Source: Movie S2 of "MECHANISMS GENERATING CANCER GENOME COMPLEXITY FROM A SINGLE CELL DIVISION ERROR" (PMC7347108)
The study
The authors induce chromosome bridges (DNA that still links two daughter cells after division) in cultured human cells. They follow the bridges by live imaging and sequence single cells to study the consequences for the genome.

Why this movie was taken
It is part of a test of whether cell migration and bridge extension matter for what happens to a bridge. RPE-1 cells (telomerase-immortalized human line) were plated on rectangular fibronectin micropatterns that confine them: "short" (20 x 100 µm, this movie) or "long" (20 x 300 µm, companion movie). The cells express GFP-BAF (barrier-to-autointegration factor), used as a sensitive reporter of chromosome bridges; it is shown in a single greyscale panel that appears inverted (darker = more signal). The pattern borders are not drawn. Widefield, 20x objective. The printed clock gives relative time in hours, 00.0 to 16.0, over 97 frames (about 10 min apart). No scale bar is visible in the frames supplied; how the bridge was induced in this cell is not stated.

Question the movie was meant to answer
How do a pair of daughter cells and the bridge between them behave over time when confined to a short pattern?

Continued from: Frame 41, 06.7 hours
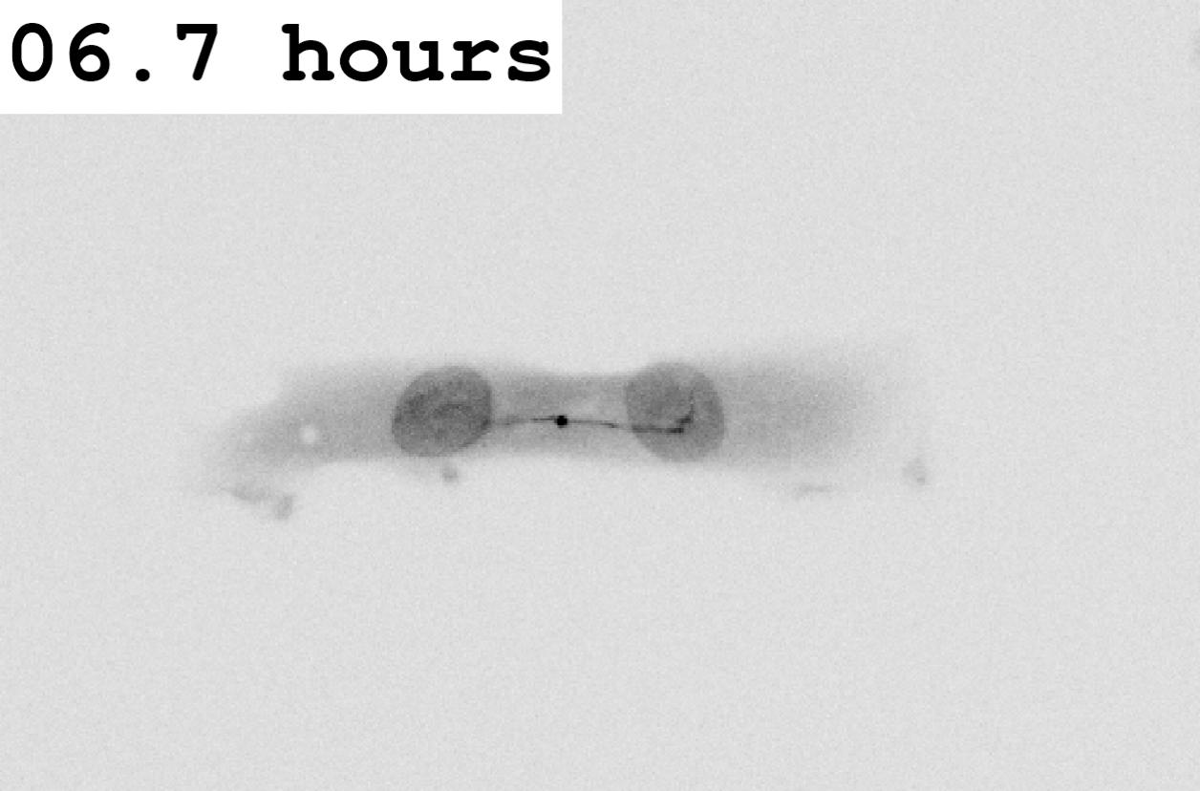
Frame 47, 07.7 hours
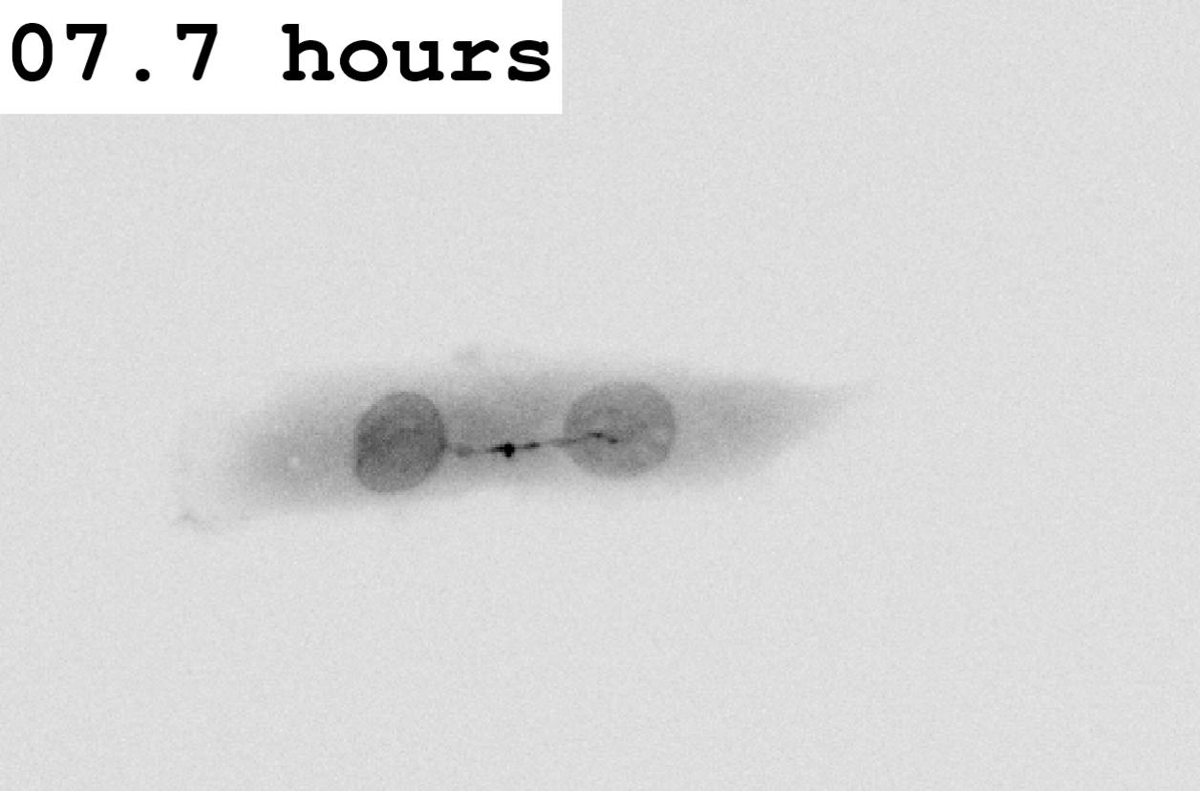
The first daughter has drawn back from her end of the strip, so the pair has gone from slow stretching of its bridge to slackening it; whether this becomes a full reversal cannot be told yet. The sister's frayed end did not become a retracting tail: by 7.2 hours it had re-spread into a blunt, ruffling front at about its former reach, supporting a strip limit there. The nuclei crept apart until about 7.3 hours. The first daughter's outer end then drew in and tapered by 7.7 hours while her nucleus moved toward the sister, probably through rear adhesion release and actomyosin contraction.

The bridge survives, its GFP-BAF strand straightest near maximum separation, when the hooked base also flattened, as if slack had been taken up. As tension eased, the strand bent at the dot, which became irregular with small beads beside it; this favours gathered chromatin, though a midbody could still lie there. A fainter swelling beside the sister's nucleus may be bridge chromatin in a widened envelope. The waist has filled in, again hiding the cell boundary.

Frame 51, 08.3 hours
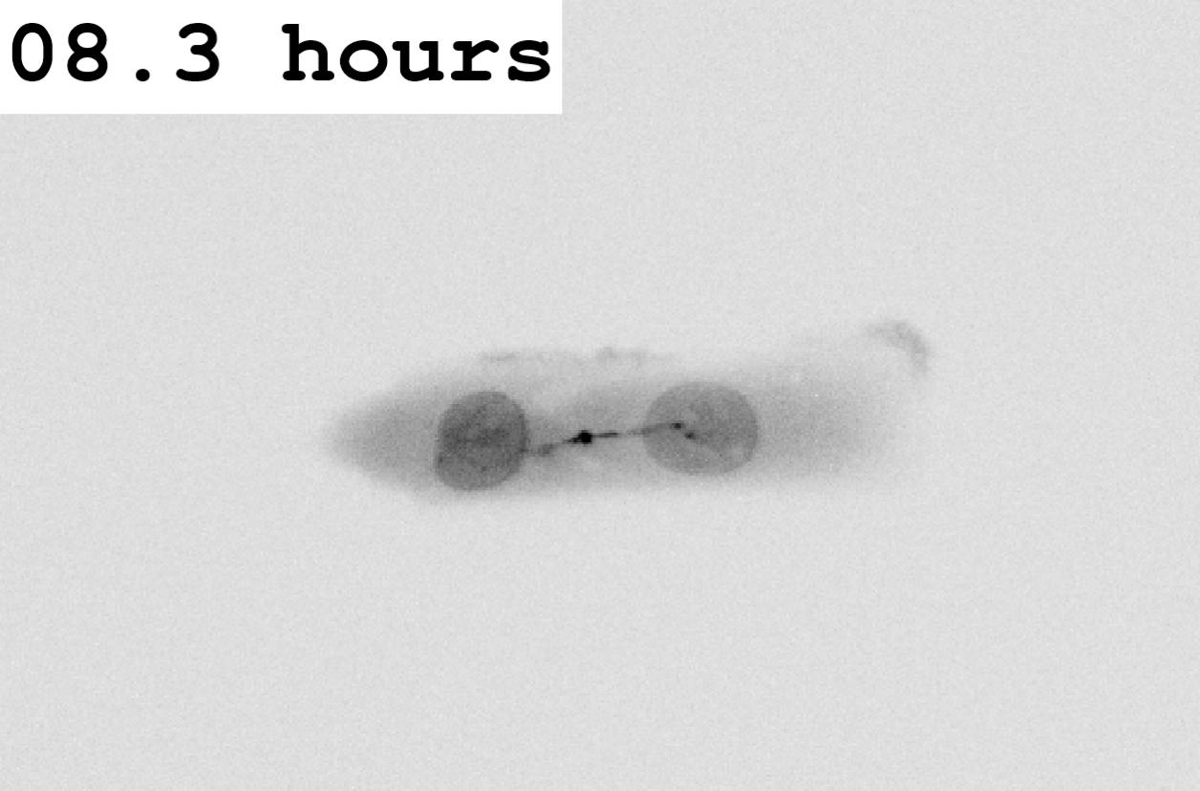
The first daughter has resumed moving toward her end of the strip, and her sister is now following, so the bridge is carried along with little net change in length. The first daughter's tapered end re-spread by 7.8 hours, and its ruffling front reached the same place from 8.0 to 8.3 hours, supporting a strip limit there. Her nucleus kept moving toward that stalled front, slightly lengthening the bridge until 8.2 hours. The sister's blunt end then slanted and, within 10 minutes, drew in sharply as its nucleus surged forward, restoring the former separation. Rear adhesion release and actomyosin contraction probably drive this.

The GFP-BAF strand survives. Its dot has rounded up again, so chromatin clump and midbody remain possible. The swelling beside the sister's nucleus persists and the strand bends there, suggesting a stable part of the bridge under low tension. Coordinated movement alone cannot show whether abscission has occurred.

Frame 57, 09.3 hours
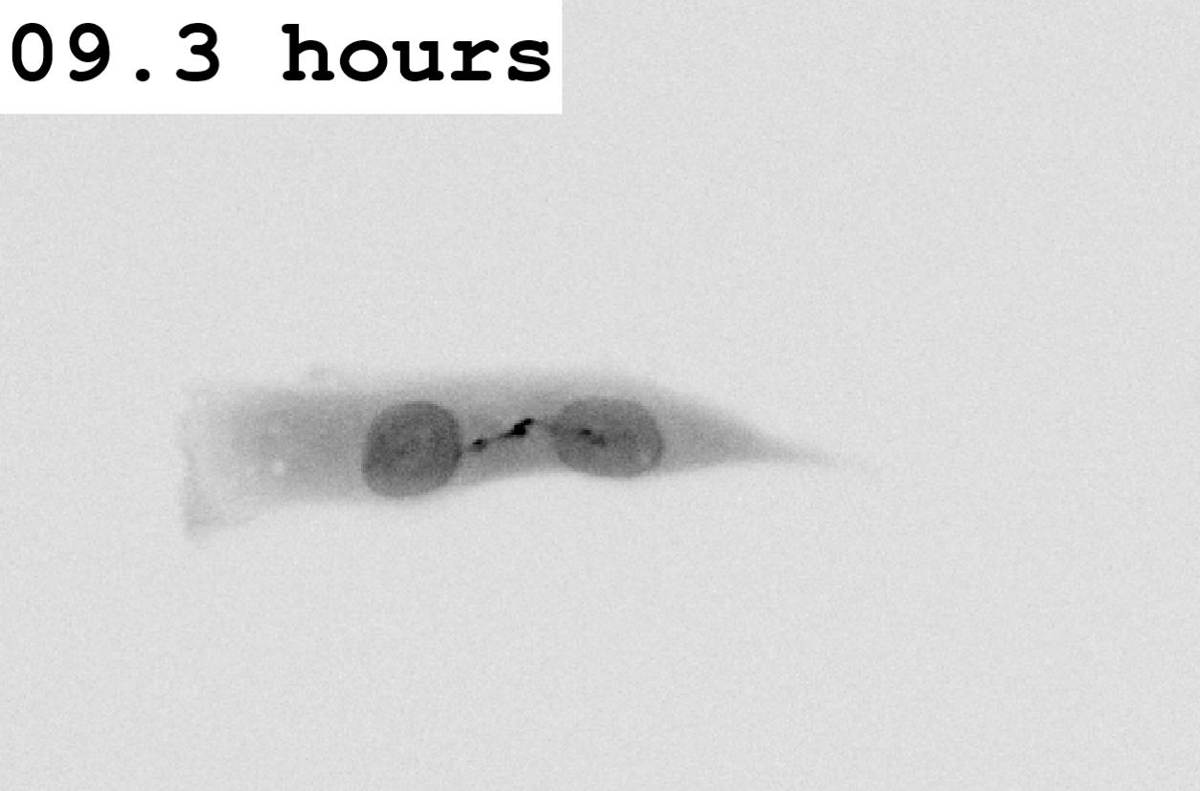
The pair has turned back toward the sister's end of the strip, with the sister now leading and the first daughter following, so the bridge is moved along and slackened rather than extended. The sister's retracted end stayed tapered until 8.5 hours, then re-extended within about 10 minutes and broadened into a ruffling front that has stopped advancing, probably at the strip's limit. From 8.8 hours the first daughter's blunt end narrowed into a tail, and both nuclei moved the same way, the first daughter's fastest between 8.8 and 9.0 hours; actomyosin contraction at that rear is the likely driver.

The swelling beside the sister's nucleus became intensely GFP-BAF-rich at 8.5 hours, then shrank to a persistent bead by 8.7 hours. BAF binding DNA exposed by a local envelope rupture, followed by resealing, could explain this, as in other work [PMC8053085]. Bunched chromatin is possible, but equally close nuclei at 9.2 hours produced no similar flare.

The bridge apparently survives: its strand kinks sharply at an elongated dot, consistent with low tension and gathered chromatin, although its link to the first daughter is faint.

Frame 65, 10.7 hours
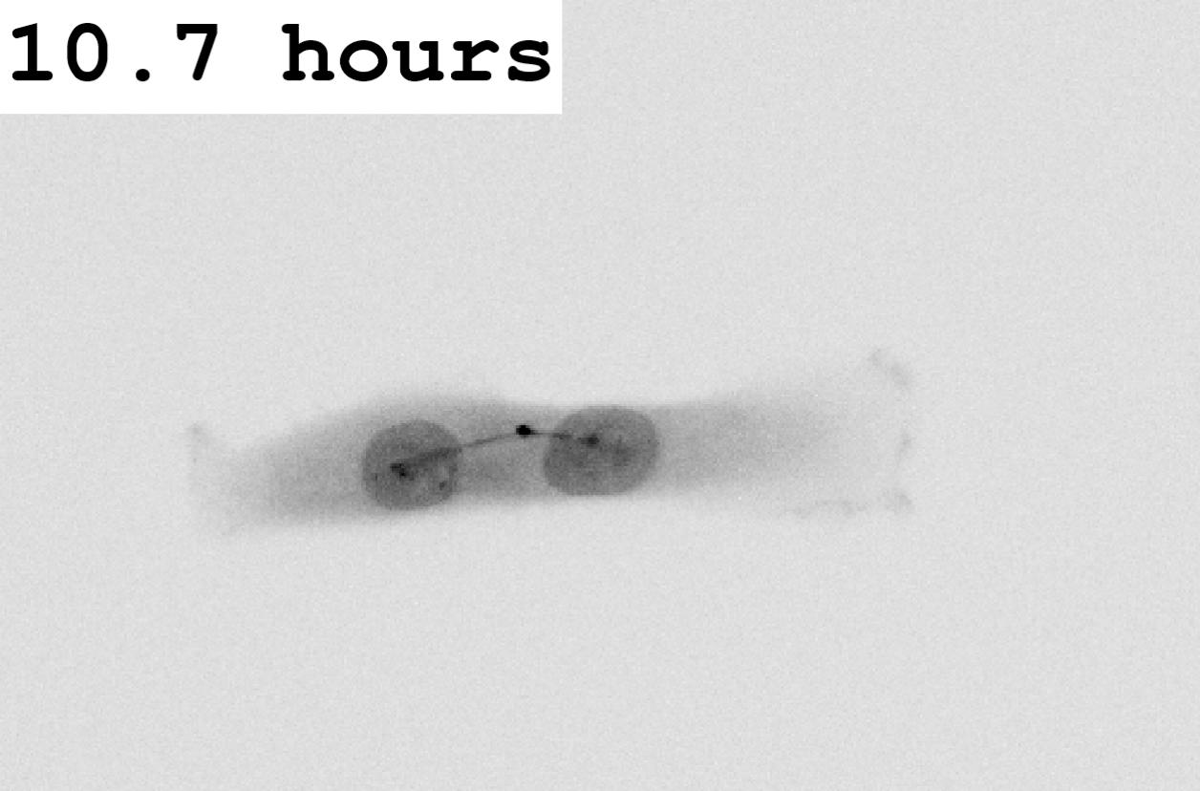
The confined daughters have exchanged ends again, so their bridge was folded, then drawn out without breaking. The first daughter's nucleus kept closing on its sister while the sister's outer front stalled at the probable strip limit. The sister then apparently sent a ruffling arm back alongside the first daughter's tail. From 9.8 to 10.5 hours the nuclei moved rapidly past each other, flattened together at 10.2 hours, and rounded once apart; the first daughter's paired foci help identify its nucleus. The sister's new front is now broad and ruffled and still creeping toward the opposite end of the strip.

As the nuclei met, the dot broke into several GFP-BAF beads, formed a rod along their seam, then became one compact dot. This favours slack chromatin gathering and redrawing, though a midbody could still lie there.

The strand is now continuous and straighter although the nuclei are about as far apart as at 9.3 hours. Passing probably left its bases farther apart, so the strand crosses over both nuclei and its slack is taken up.

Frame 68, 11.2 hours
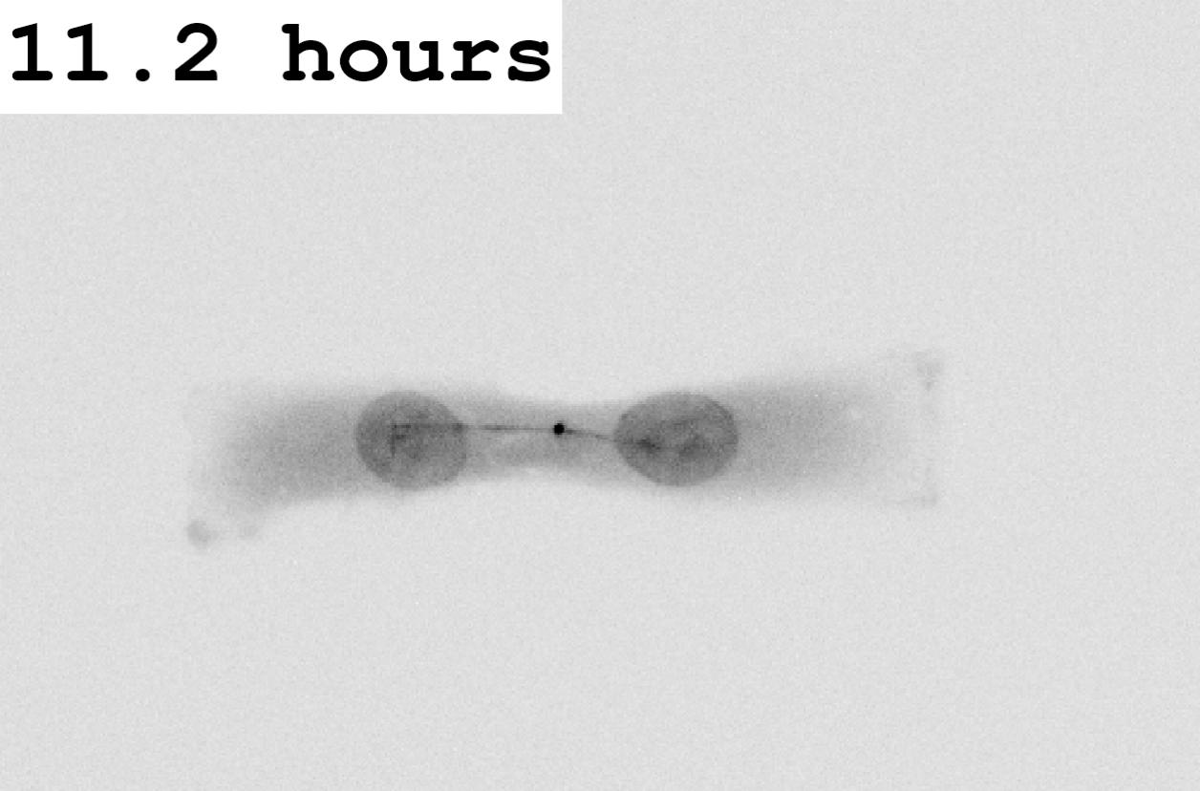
The daughters are pulling apart after their exchange, and they are now lengthening the bridge as well as taking up its slack. The sister led: her front advanced until 10.8 hours, then held, and her nucleus kept moving outward before slowing. The first daughter's tapered end re-spread into a ruffled front. Her nucleus briefly trailed her sister's, then reversed after 11.0 hours. Together the cells now cover a region about five times longer than wide, matching the 20 x 100 µm strip, so further separation must come mainly from nuclei moving toward stalled fronts.

The GFP-BAF strand remains continuous on both sides of its compact dot, with only a slight bend, suggesting rising but modest tension. In the first daughter's nucleus, the clumped base has become a fainter, hooked line, perhaps chromatin being drawn out or an envelope fold. The waist has narrowed, but abscission remains unreadable. A pale round inclusion behind the sister's front could be another macropinosome.

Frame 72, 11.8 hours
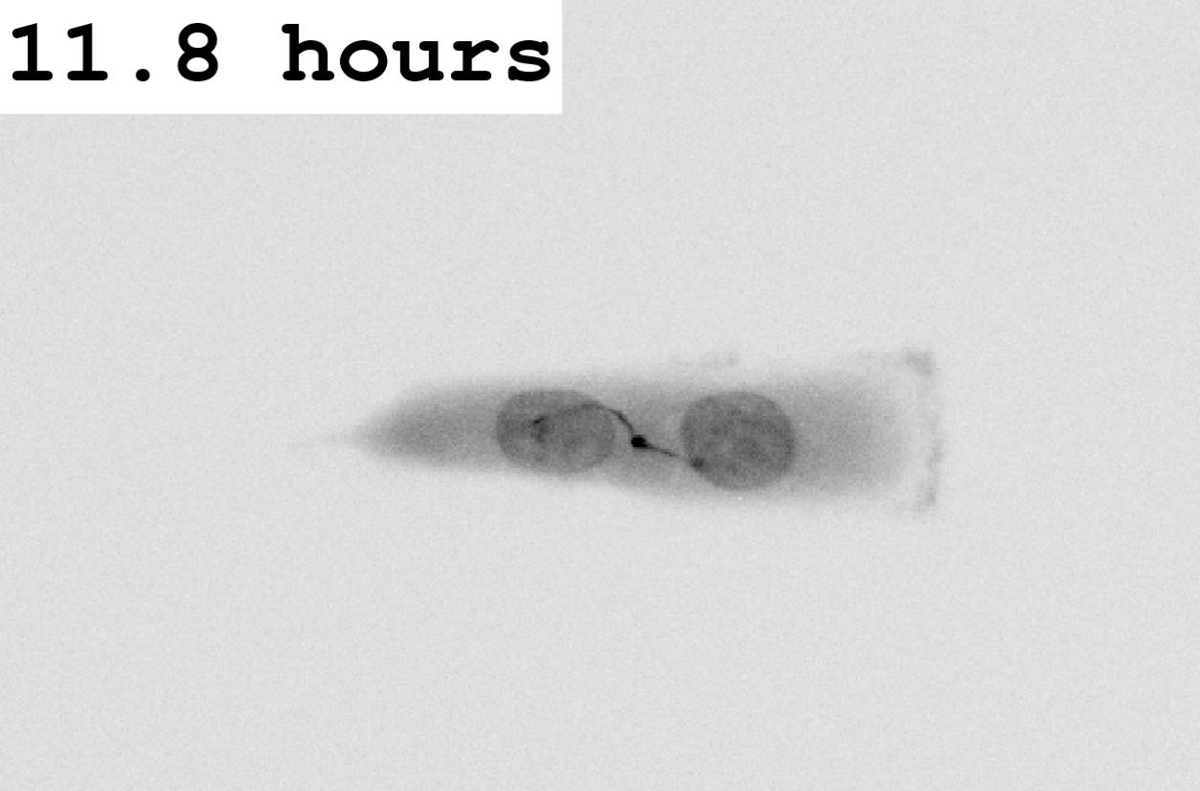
The confined pair has reached another extension limit, and its bridge is going slack again because the first daughter has reversed. The nuclei separated slightly until 11.3 hours, while the GFP-BAF strand was nearly straight. The first daughter's ruffled front then slanted and drew in, leaving a pointed tail with a fine strand by 11.8 hours. Her nucleus accelerated toward her sister, probably as rear adhesions released and actomyosin contracted. The sister's nucleus also moved outward, but more slowly and toward a ruffling front that had stopped at its former reach. The gap therefore shrank by about a third, although both cells now move the same way.

The bridge survives, apparently continuous, but bends sharply at the dot, and its strand looks thicker, as expected of chromatin relaxing and gathering. In the first daughter's nucleus the line that had run straight to its base now bows into an arc along the upper side of the nucleus, and the focus at its end is denser. A line that slackens together with the strand favours bridge chromatin over an envelope fold. The waist has filled in, so abscission remains unreadable.

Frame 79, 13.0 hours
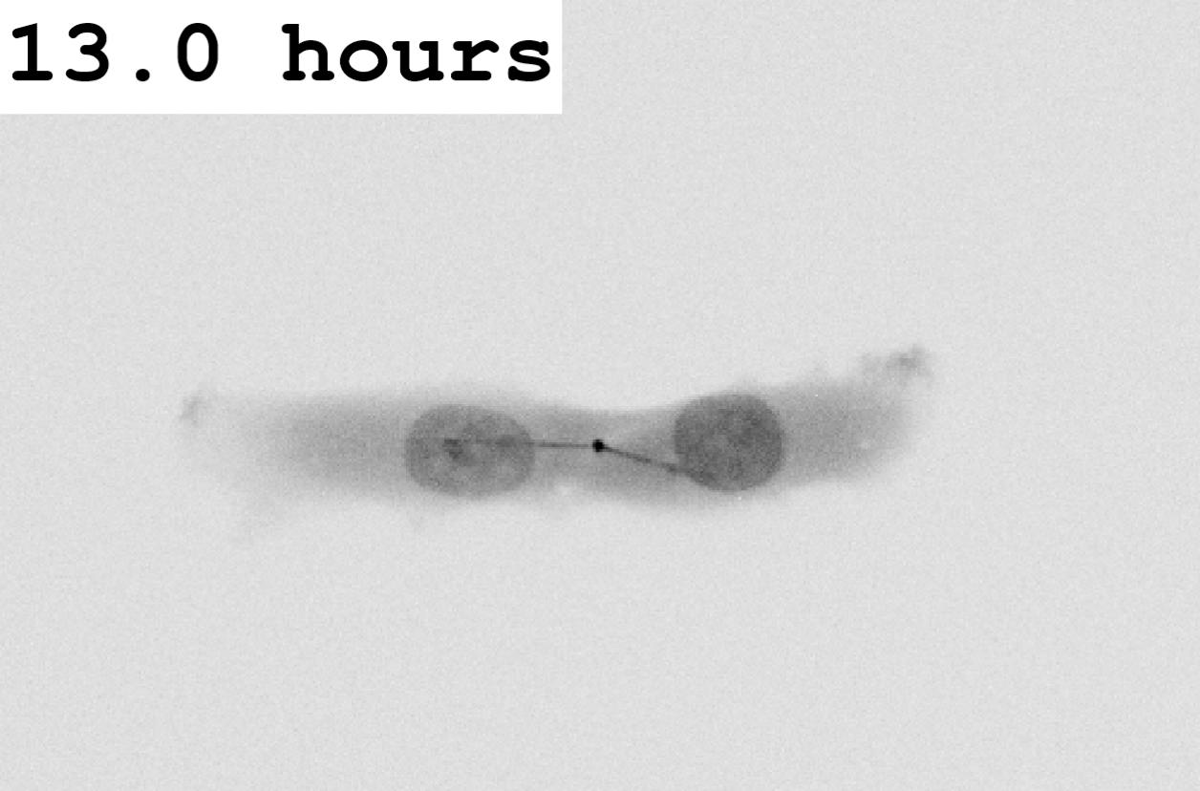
The first daughter has reversed again, so the bridge has gone from slack to stretched without breaking. The nuclei closed until about 12.0 hours and held for ten minutes. Her fine tail then widened into a ruffled front, and her nucleus followed it outward, fastest between 12.3 and 12.8 hours before slowing. Her sister's nucleus barely moved while her outer end narrowed, with ruffles switching between its corners near the former reach. The bridge was therefore extended mainly by one daughter's migration, probably with the sister acting as an anchor near the strip's limit.

The GFP-BAF strand remains continuous. When slack, its dot became a thick, elongated clump; when drawn out, it became compact and the strand thin, supporting reversible gathering of chromatin. The arc across the first daughter's nucleus has straightened toward its focus, as tension would do. At 12.8 hours a pale wedge between the cells pointed at the dot, suggesting it sits at their boundary, where a midbody could also lie. A slight bend persists, and abscission remains unreadable.

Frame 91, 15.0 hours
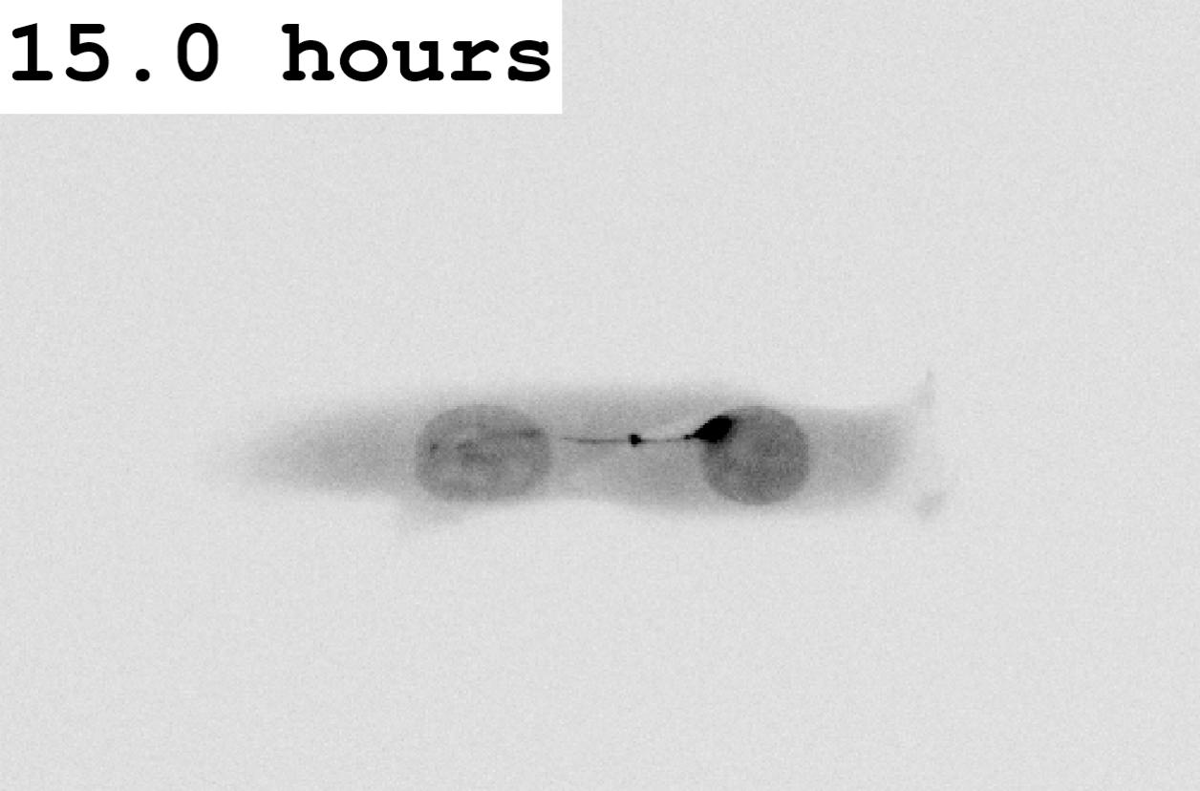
The daughters stretched their bridge to its greatest length, about 45 µm between nuclear centres, then slackened it, and the sister's side has probably ruptured its envelope without breaking. The first daughter's nucleus moved outward until 13.7 hours and the sister's followed by 14.0 hours. The first daughter's outer end then tapered and her nucleus turned back, fastest by 14.7 hours.

From 13.2 hours a faint swelling lay on the strand beside the sister's nucleus. It condensed into a GFP-BAF bead at 13.3 hours, faded again, then became an intense, spindle-shaped bulb at 13.8 hours that has lasted over an hour, far longer than the 8.5-hour flare. As the bulb appeared, GFP-BAF fell by about a third in the sister's cytoplasm and slightly in her nucleus. Her own BAF has probably bound exposed bridge DNA, as cytoplasmic BAF does at ruptures in other work [PMC8053085]. The first daughter's cytoplasm did not dim over the next hour, so the two cytoplasms no longer mix freely and abscission is probably complete, or any canal is nearly closed around the bridge. A pale seam between the cells, leading to the dot from 14.3 hours, fits this.

A broken stub is unlikely, because a faint thread joined the bulb to the sister's nucleus at 14.0, 14.7 and 14.8 hours. The bulb now overlaps her nuclear rim, so continuity there cannot be read.

